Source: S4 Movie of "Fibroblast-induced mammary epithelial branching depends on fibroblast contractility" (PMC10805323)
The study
The authors grow primary mouse mammary organoids (pieces of epithelium with inner luminal and outer myoepithelial cells) in 3D Matrigel, with or without primary mammary fibroblasts, and test what the fibroblasts do to the shape of the epithelium.

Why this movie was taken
Drugs added to the medium reach both cell types, so here a gene was targeted in the fibroblasts only. Myh9 encodes a non-muscle myosin II heavy chain, part of the cell's contractile machinery. Wild-type (ICR) fibroblasts were transfected with siRNA and mixed with untransfected organoids in Matrigel the next day. Left (siNC): control siRNA. Right (siMyh9): siRNA against Myh9; which of the two siRNAs is not stated. Bright-field, no fluorescent marker. Fibroblasts are dispersed as single cells around the organoid. One image per hour with manual refocusing every day; the printed clock runs from 0:00 to 107:00 (hours), although the caption says 5 days. Scale bar 200 µm.

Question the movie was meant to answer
Does lowering Myh9 in the fibroblasts change how the organoid's shape develops over the culture, compared with control fibroblasts?

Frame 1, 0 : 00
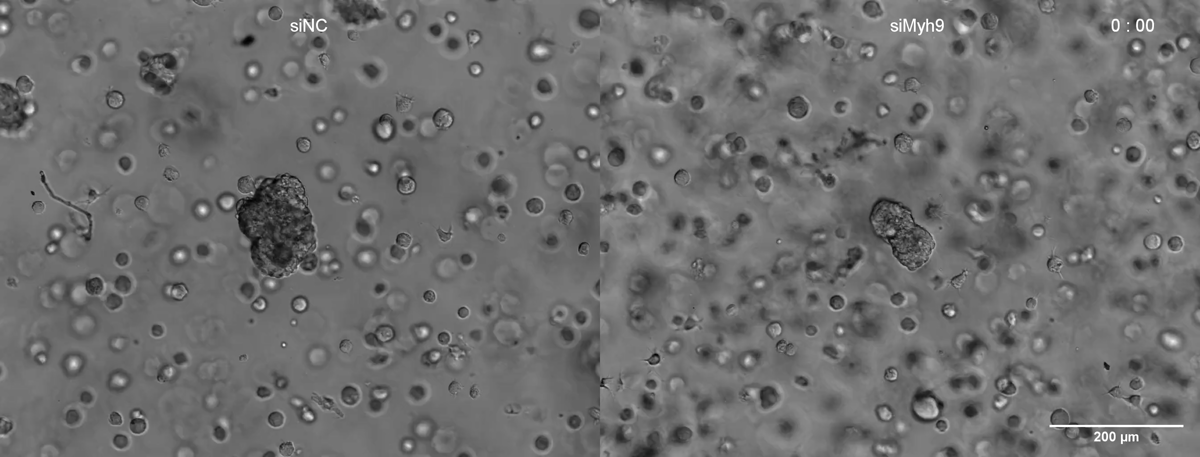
Each gel holds a fragment of mammary epithelium, with luminal cells inside and contractile myoepithelial cells outside, surrounded by single fibroblasts in Matrigel. In the gland, stromal fibroblasts guide the epithelium with secreted growth factors and by remodelling and pulling on the matrix. Non-muscle myosin II drives that pulling: its heavy chains assemble into filaments that slide actin, so a spread, attached fibroblast can generate tension. Because only the fibroblasts received Myh9 siRNA, the experiment asks whether their contractility, rather than the epithelium's own, helps determine organoid shape. Knockdown may be partial and temporary, and growth-factor supply should be less directly affected, though that is not tested here.

At the start, neither epithelium has branched. The control organoid is a compact, dense, bluntly lobed mass with individual cells bulging at its edge; the siMyh9 organoid is smaller and two-lobed, so later sizes must be judged against these different starting points. Nearly all fibroblasts in both gels are round and separate, as expected of freshly embedded cells that have not yet gripped the matrix. A few round cells already touch the control organoid, probably fibroblasts, but bright-field cannot establish their identity. Any difference in fibroblast contractility has therefore had little opportunity to act on the epithelium.

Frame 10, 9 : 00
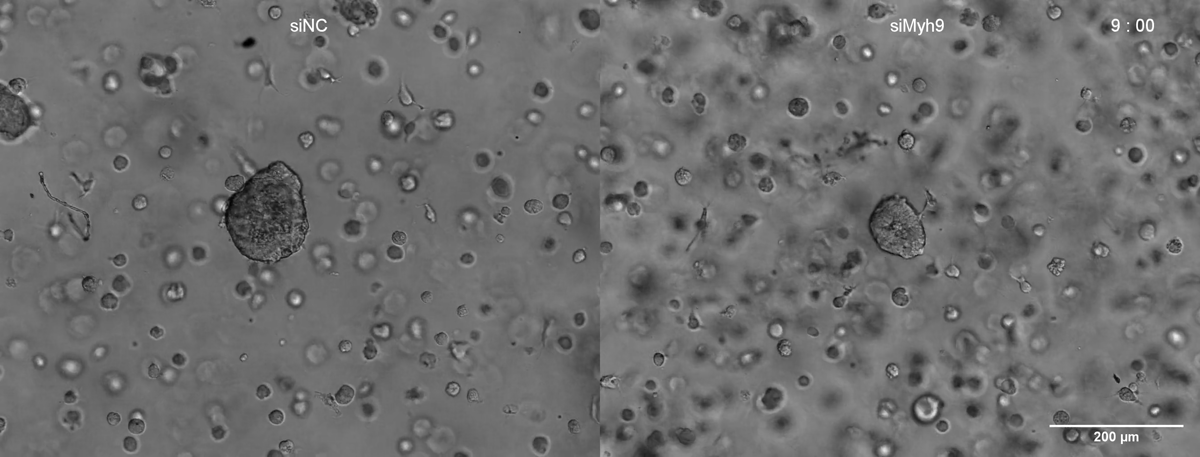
Both epithelial fragments are rounding up and sealing their surfaces. The control organoid loses its lobes within about six hours and takes in the last bulging cells at its edge by 7–9 h, leaving a smooth, continuous border, while the two siMyh9 lobes merge into one oval body, with the cleft disappearing more gradually. Neither grows, so this is mainly rearrangement: the cells are probably strengthening cadherin junctions and tightening their outer actomyosin, which minimises exposed surface. Both epithelia still have their own Myh9, and rounding in both gels suggests this step does not require normal Myh9 levels in the fibroblasts.

A minority of fibroblasts in each gel begin to spread, becoming spindle-shaped or branched, although most remain round. A thin process extends from beside the control organoid by 6 h, and a branched cell reaches the siMyh9 organoid by 8–9 h; both are probably fibroblasts. Early extension relies largely on actin polymerisation, so knockdown cells can reach outward without necessarily pulling normally. Neither organoid has budded.

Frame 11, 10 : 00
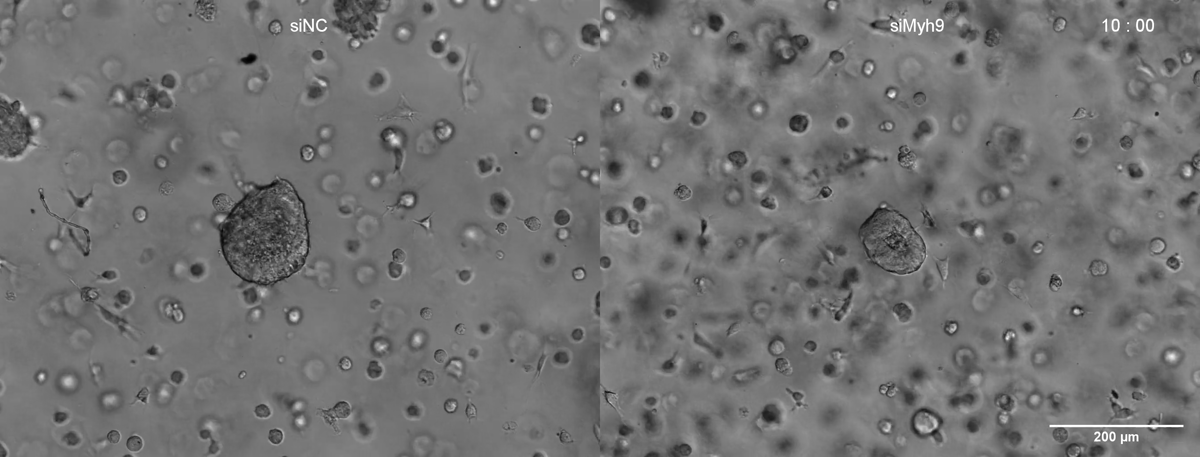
Fibroblasts in both gels are seen at a range of stages from rounded to polarised. The gels were refocused between these frames, so the extra spindle and stellate cells near both organoids are mostly cells brought into view, and single cells cannot be followed safely from one frame to the next. I would therefore not rank the two gels by spreading rate, nor read the different outlines of individual siMyh9 cells as an hour of shape change. What the new plane does show is that some knockdown fibroblasts have already spread and polarised. That says nothing yet about how much force they exert, and residual Myh9 or another non-muscle myosin II could still contribute.

The branched cell that reached the siMyh9 organoid stays beside it, and a short stub of its process is still visible at the epithelial border. The gap between stub and cell is probably a part of the process lying out of focus, so the contact may well persist. The denser centre now visible in the siMyh9 organoid was also probably present before. Both epithelia remain compact, smooth-edged and unbranched, so fibroblast spreading is preceding any branching response.

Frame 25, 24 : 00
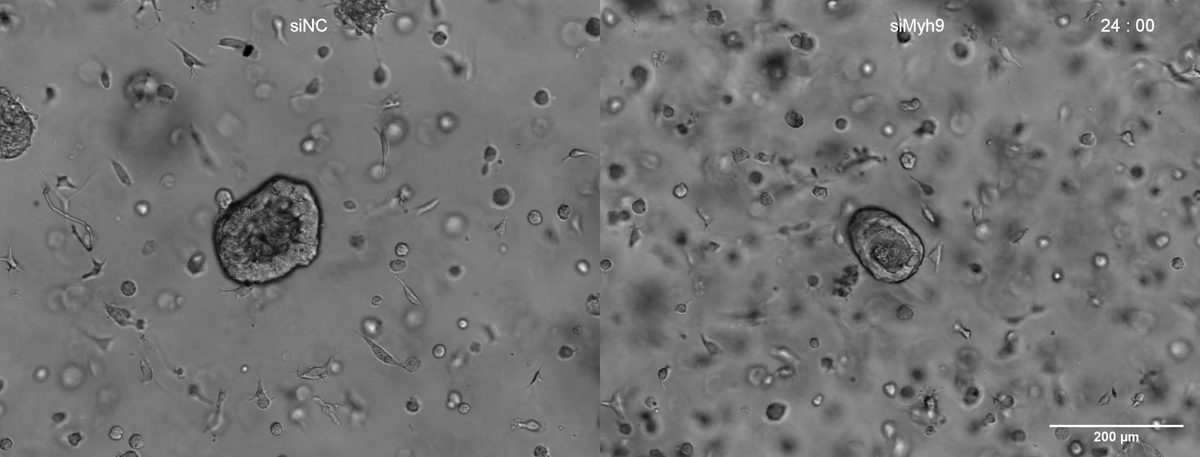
Both epithelia have moved from rounding up to enlargement and internal reorganisation, still without buds. The control organoid's projected area grows by roughly a fifth and its outline becomes more angular, while the siMyh9 organoid expands as a smooth oval by about two fifths. Proliferation, cell swelling or fluid entry could each contribute, and this early expansion is clearly not prevented by the knockdown fibroblasts. In the siMyh9 organoid a paler outer zone separates gradually from a denser core and is well defined from about 15 h, suggesting that the cells are sorting into layers or starting a lumen. The control shows a similar pattern later, at 22–24 h.

More fibroblasts become spindle-shaped in both gels, though many stay round. A branched, probably fibroblast, cell keeps a thin process on the siMyh9 border from 12 to 18 h, and a second touches it briefly at 14 h; by 24 h the spindle cells beside this organoid are close but not clearly joined to it. In the control gel, a branched cell with thin processes holds the organoid's lower border. Fibroblasts therefore reach epithelium in both gels, and some knockdown contacts last for hours, before either epithelium has branched.

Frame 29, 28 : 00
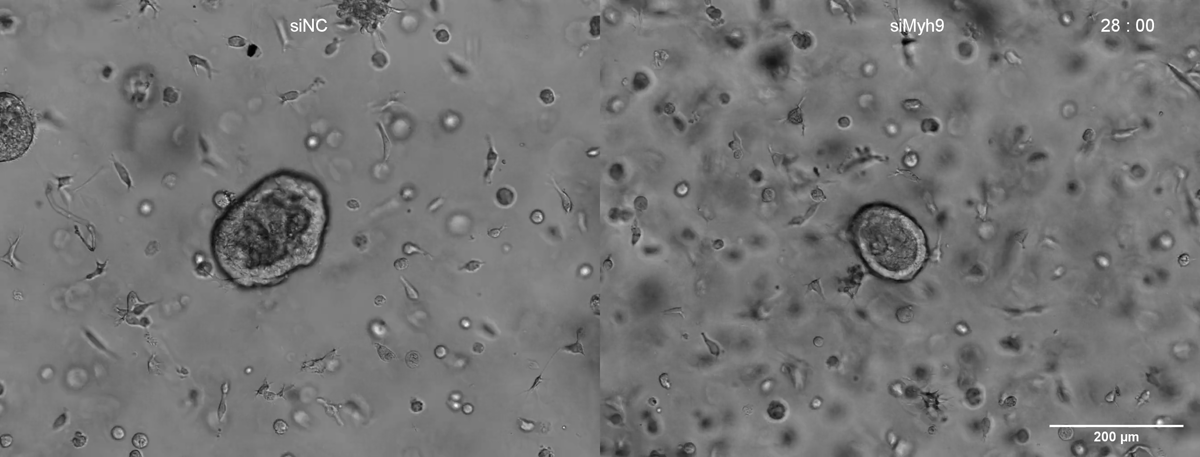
Both epithelia keep enlarging slightly and smoothing their surfaces, with no buds. The control organoid loses some of its angularity, while the siMyh9 organoid becomes a broader oval. In both, a paler rim surrounds a darker interior, consistent with an outer epithelial layer around a disordered core or early lumen. The coarse clump inside the siMyh9 organoid becomes less distinct, perhaps because core cells or debris rearrange, though a focus shift at 28 h may contribute.

The siMyh9 fibroblasts remain motile. One round cell grows several thin spikes from 25 h onward. Another, just above the organoid, compacts, re-extends a leading process, then stretches and moves away from the epithelium. A third, beside the organoid, appears to reach its border by 26 h and is still there at 28 h. Reduced Myh9 again does not evidently prevent fibroblasts from protruding, moving or reaching epithelium. Whether such contacts transmit normal tension remains unseen.

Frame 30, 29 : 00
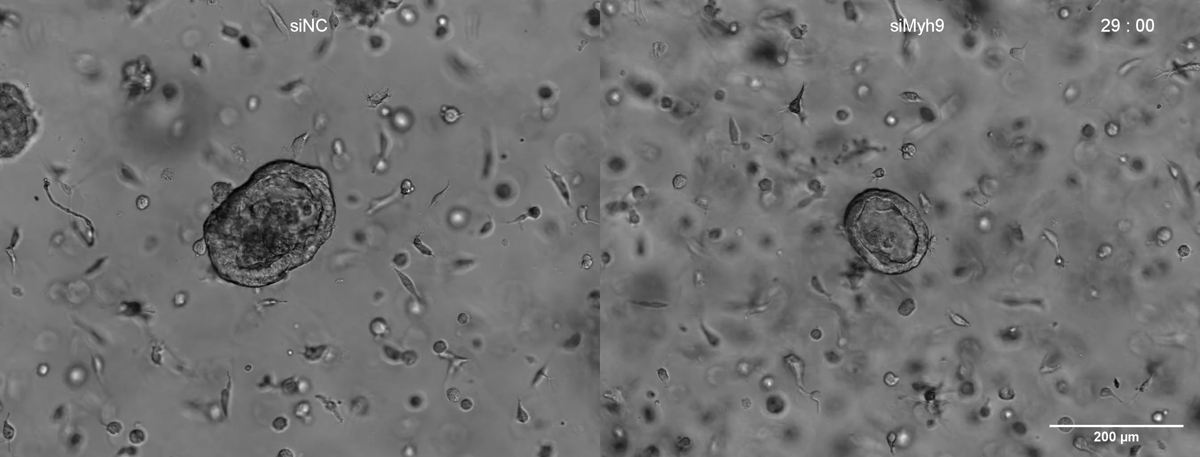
Both epithelia now resolve as a wall of cells around a partly filled interior. The gels were refocused between these two frames, so this organisation was probably already there and has come into view rather than formed within an hour. In the control, a broad cellular rim has a distinct inner boundary, with rounded cells or dense debris inside. The siMyh9 organoid shows a similar rim around a paler centre. This strengthens the early-lumen reading: the outer cells are probably polarising into an epithelium while unincorporated or dying cells collect inside, though bright-field cannot separate luminal from myoepithelial layers. Layering in both gels suggests it does not need normal fibroblast Myh9.

The control border is gently undulating at this plane, so the smoothing I described at 28 h was partly defocus. These shallow contours are not buds. Two rounded cells remain against the control's border, but most other fibroblasts cannot be matched across the refocus, so apparent spreading differences are not informative.

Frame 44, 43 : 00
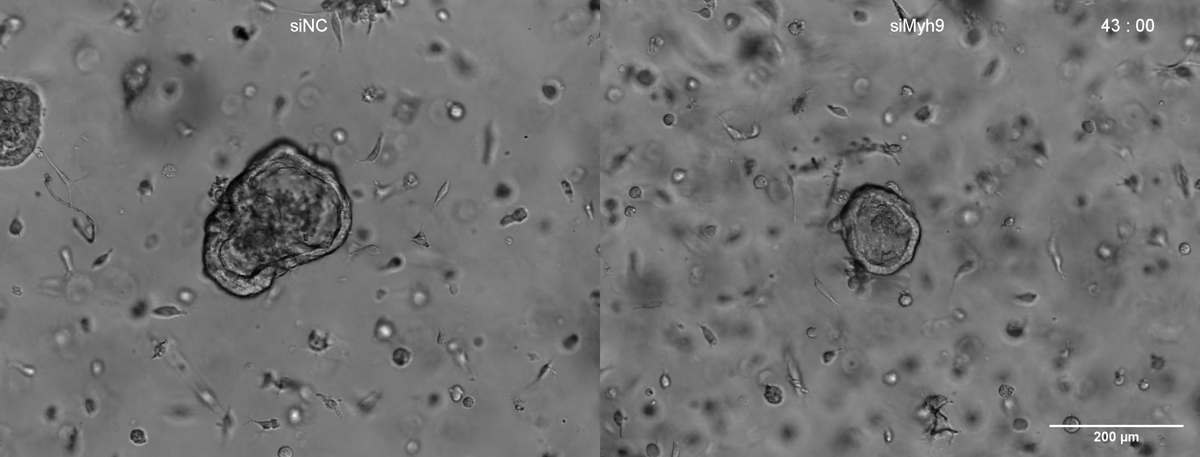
The two epithelia now diverge in shape: the control organoid inflates and folds into two broad lobes, its projected area rising by about a third, while the siMyh9 organoid swells and then falls back. In the control, the upper lobe's wall thins as its interior clears and dark clumps spread apart, so fluid secretion and cell rearrangement are probably widening the lumen. The lower wall indents from about 34 h and forms a distinct notch by 41 h, leaving a thicker-walled lower lobe. Uneven expansion, local epithelial constriction or restraint by matrix or fibroblasts could each cause this fold. A small cell-like bump lies at the notch, but its role is unclear. This lobing could precede branching, but no narrow bud has formed.

The siMyh9 organoid also clears its interior and becomes rounder until about 36 h, gaining roughly a tenth in area, then loses that gain by 42 h as its wall thickens, probably by losing lumen fluid or contracting. It can thus inflate, but it does not fold. Several cells, probably knockdown fibroblasts, move in and settle on its border from about 35 h, so lack of contact does not easily explain its simpler shape. Weaker fibroblast pulling would fit, but its smaller starting size could too. One cell attached to the control turns granular and breaks up, probably dying.

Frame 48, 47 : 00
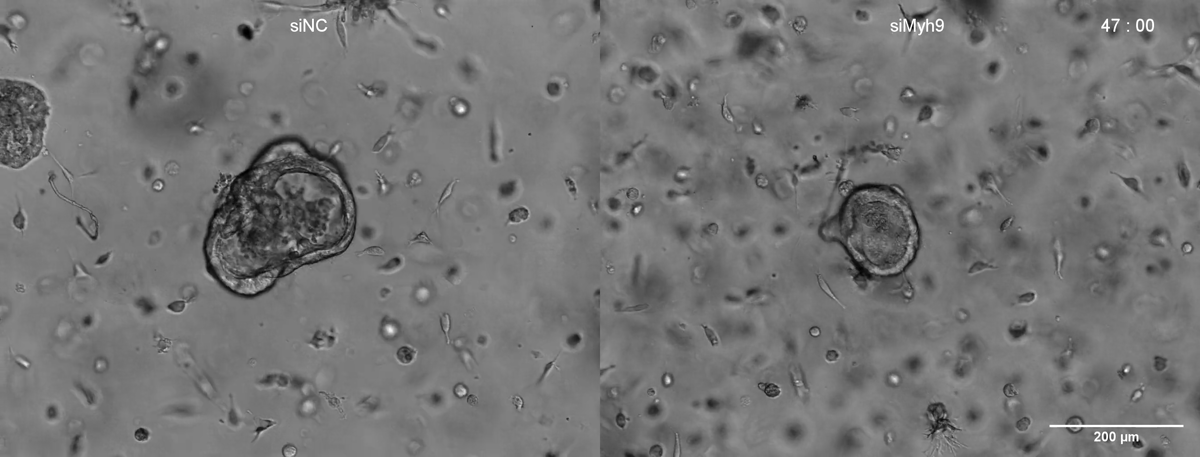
The control epithelium is reshaping its wall more than growing. The cells at the top of its upper lobe form a thicker, paler dome from about 45 h, while the cleared lumen beneath becomes a smaller, rounder compartment set back from that edge. Cells are probably accumulating or rearranging locally, since such thickening can precede a bud; a wall tilting through the focal plane could look similar. The lower notch persists but becomes shallower and less sharp, so it is not steadily deepening into a cleft. No narrow branch has formed.

The siMyh9 organoid stays about the same size, while a small knob on the side facing the control gel, present at 43 h, enlarges into a pointed projection with a broad base by 47 h. This is probably an attached, spreading fibroblast or a bit of epithelium drawn out beside one; its tapered shape and lack of a lumen argue against a true bud. On another flank, a round knockdown cell sprouts several spikes at 44–46 h and reaches the epithelium with one process by 47 h. Away from the organoid, a stellate siMyh9 fibroblast cluster compacts while retaining radiating processes. Protrusion, contact and shape change therefore all remain possible after knockdown.

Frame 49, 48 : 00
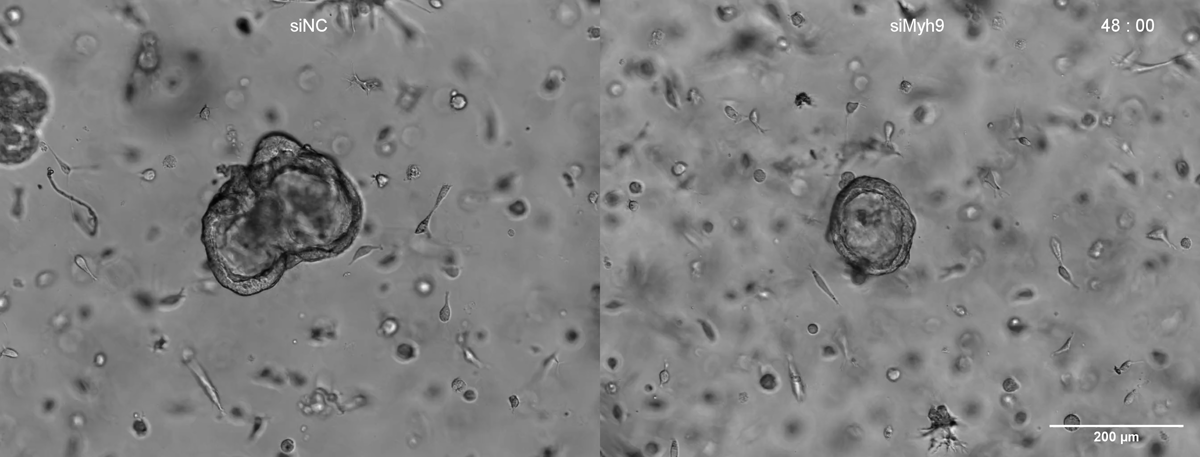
The control epithelium now resolves as a folded, multi-lobed wall around a lumen. The gel was refocused between these frames, so most of this shape was probably already present rather than formed in an hour. The pale dome on the upper lobe is a cell-filled outward bulge with a crease on its flank and no visible lumen inside. That makes the tilted-wall explanation less likely and supports local cell accumulation, perhaps an early, broad bud. The lower notch is sharp again and the wall folds inward there, so the shallowing I described at 47 h was probably partly defocus.

The siMyh9 organoid remains a single rounded body, its thick, slightly uneven wall enclosing a partly filled interior. Its pointed projection is no longer visible; it may have retracted or lie outside this plane, which further argues against a stable bud. Spindle-shaped fibroblasts are present in both gels, so the contrast in epithelial shape is not explained by a simple failure of knockdown cells to elongate.

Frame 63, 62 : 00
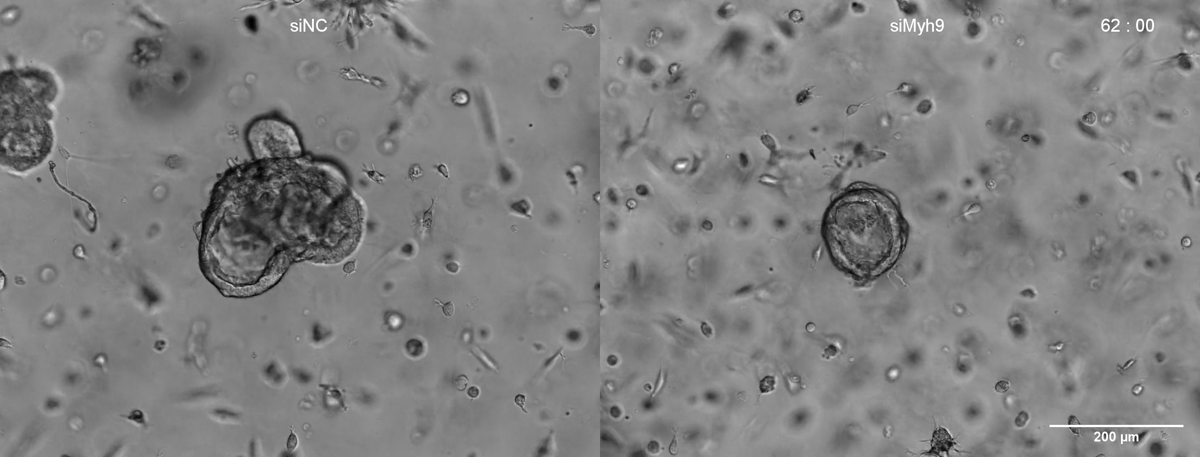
The control epithelium now forms a true bud, confirming that the cell-filled bulge at 48 h was its beginning. The bulge rises progressively and its base narrows, so by 62 h it is a rounded, smooth-fronted outgrowth with a distinct neck. It still shows no clear lumen, consistent with cells crowding into a solid tip; in embryonic mammary epithelium, tips advance by directional cell migration, supported by proliferation (PMC10300433). The wall of the adjoining lobe also becomes thicker and paler at its side, perhaps a second bulge, though a focus shift contributes.

A long cell, probably a fibroblast, reaches the shoulder beside the bud by 55 h, then shortens toward the epithelium until only a stub remains visible. It may be pulling itself in, or leaving focus. The bulge came before this contact, so this particular cell did not initiate it; but small granular or spiky cells already lay on the same shoulder at 48–52 h, so an earlier fibroblast influence there is not excluded.

The siMyh9 organoid stays rounded, similar in size and unbudded. Yet curved, flattened cells line its border by 53–62 h and a spiky cell holds its flank, all probably knockdown fibroblasts. Contact without budding fits weaker fibroblast pulling, but the smaller starting size remains an alternative.

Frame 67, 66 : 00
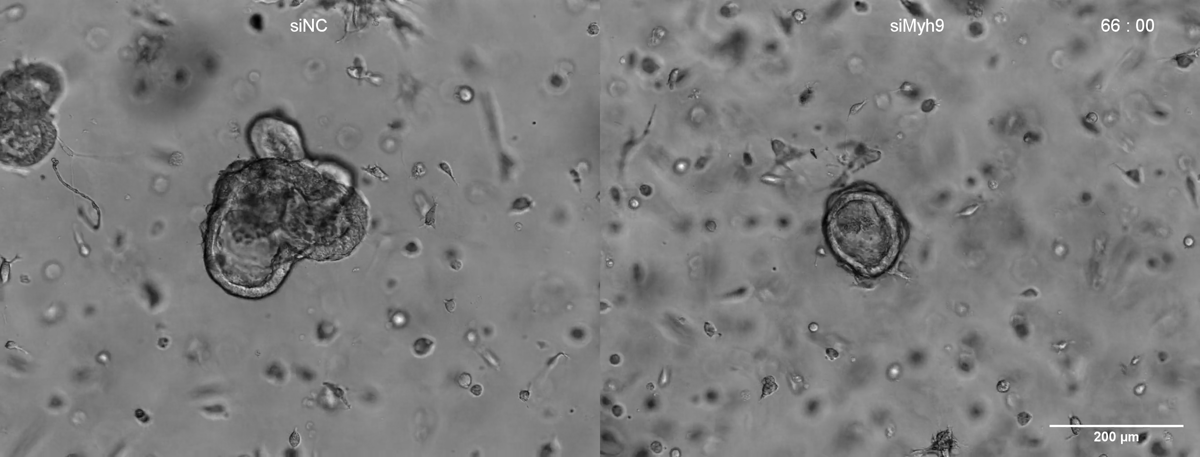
The control epithelium is consolidating its first bud and probably raising a second. The first bud lengthens only slightly and keeps its narrow neck, but its interior becomes more ordered, with a thin seam along its axis by 66 h. Its cells may be aligning around a midline before a lumen opens, though a small focus shift could also reveal such a seam. Beside it, the pale bulge noted at 62 h becomes a rounder, better-separated dome, making a second bud more likely. The opposite lobe narrows and its wall thickens, consistent with cells becoming taller or the wall contracting.

A round cell, probably a fibroblast, moves up to the control's side lobe by 64 h and then overlaps it. The spiky cells on the shoulder flatten against the epithelium, so fibroblast contact is probably increasing as the shape changes.

The siMyh9 organoid keeps its size and smooth, unbudded oval form, with a clearer rim. Nearby knockdown fibroblasts become broad and angular, so spreading and proximity alone have not produced budding here.

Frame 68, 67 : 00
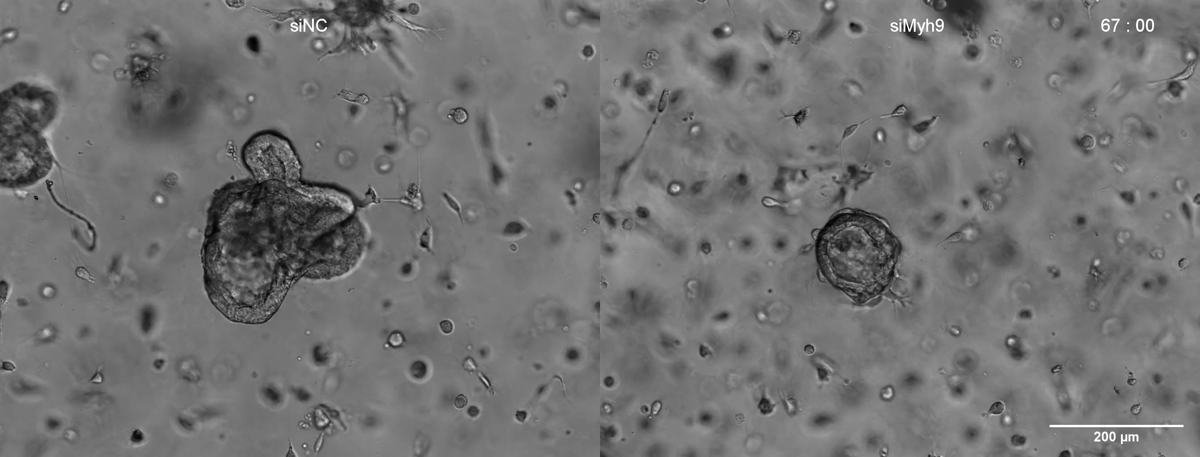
The control bud now resolves as a thick, U-shaped wall of cells around a darker central axis that runs down toward the body. This supports the axial seam at 66 h and suggests that the bud cells are organising around a midline, although an open lumen is still not clear. The gels were refocused between these frames, so this order was probably already there.

The second bulge, which I called a rounded dome, looks in this plane more like a broad, thick-walled ridge ending in a blunt point, so its status as a separate bud is less certain. A spindly cell, probably a fibroblast, sits at that point, joined by a thin, straight process to another cell farther out. A straight link would fit tension on the epithelium, but one frame cannot show pulling.

The siMyh9 organoid remains round and unbudded, with flattened cells along its border and spiky cells, probably fibroblasts, beside it. Knockdown fibroblasts can therefore probably make contact without visible budding here; whether they pull less remains unmeasured.

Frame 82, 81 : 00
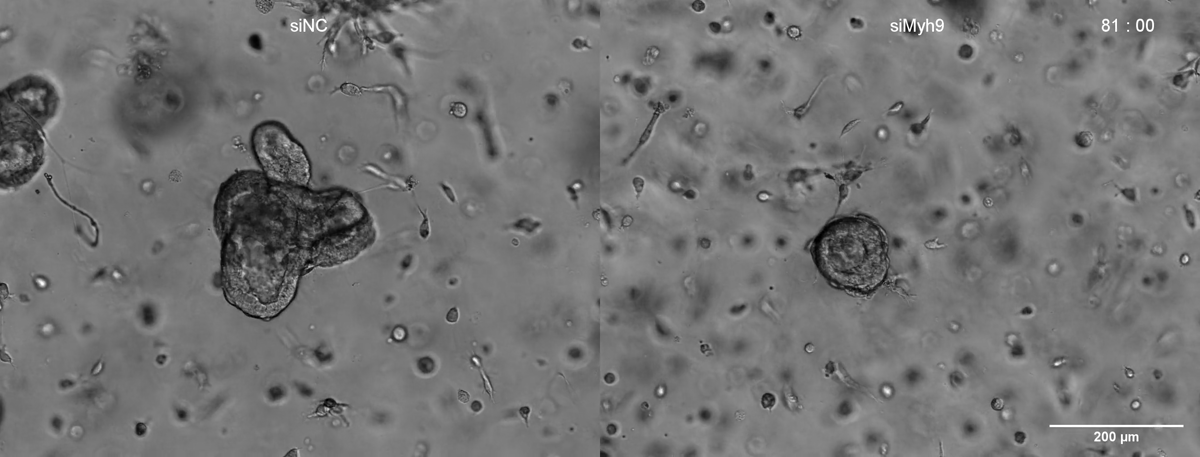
The control epithelium keeps branching, and its lobes become more separate without the whole organoid growing. The first bud lengthens from a rounded knob into a smooth oval finger, probably by cell rearrangement with some proliferation. Its axial seam becomes less distinct from about 72 h, so either the cells rearranged or the midline tilted out of focus; continuous lumen opening is not supported. The main lobe narrows around its lumen, and the side ridge changes from a blunt point to a rounded, thick-walled lobe, making a second outgrowth more likely again. The spindly cell at that point flattens or leaves view by 79–81 h, but a thin, straight process still reaches the shoulder, so continued pulling there is neither shown nor excluded. In the cleft between the main and side lobes, a small cell becomes visible by 71 h and then stretches across the groove like a strap. It is probably a fibroblast, placed where it could help hold or deepen the cleft.

The siMyh9 organoid loses about a sixth of its projected area and becomes rounder, perhaps through compaction or fluid loss. A knockdown fibroblast above is joined to it by a thin process from about 73 h, and from 79 h a cell body moves down that strand toward the epithelium. No bud forms, so contact alone still seems insufficient.

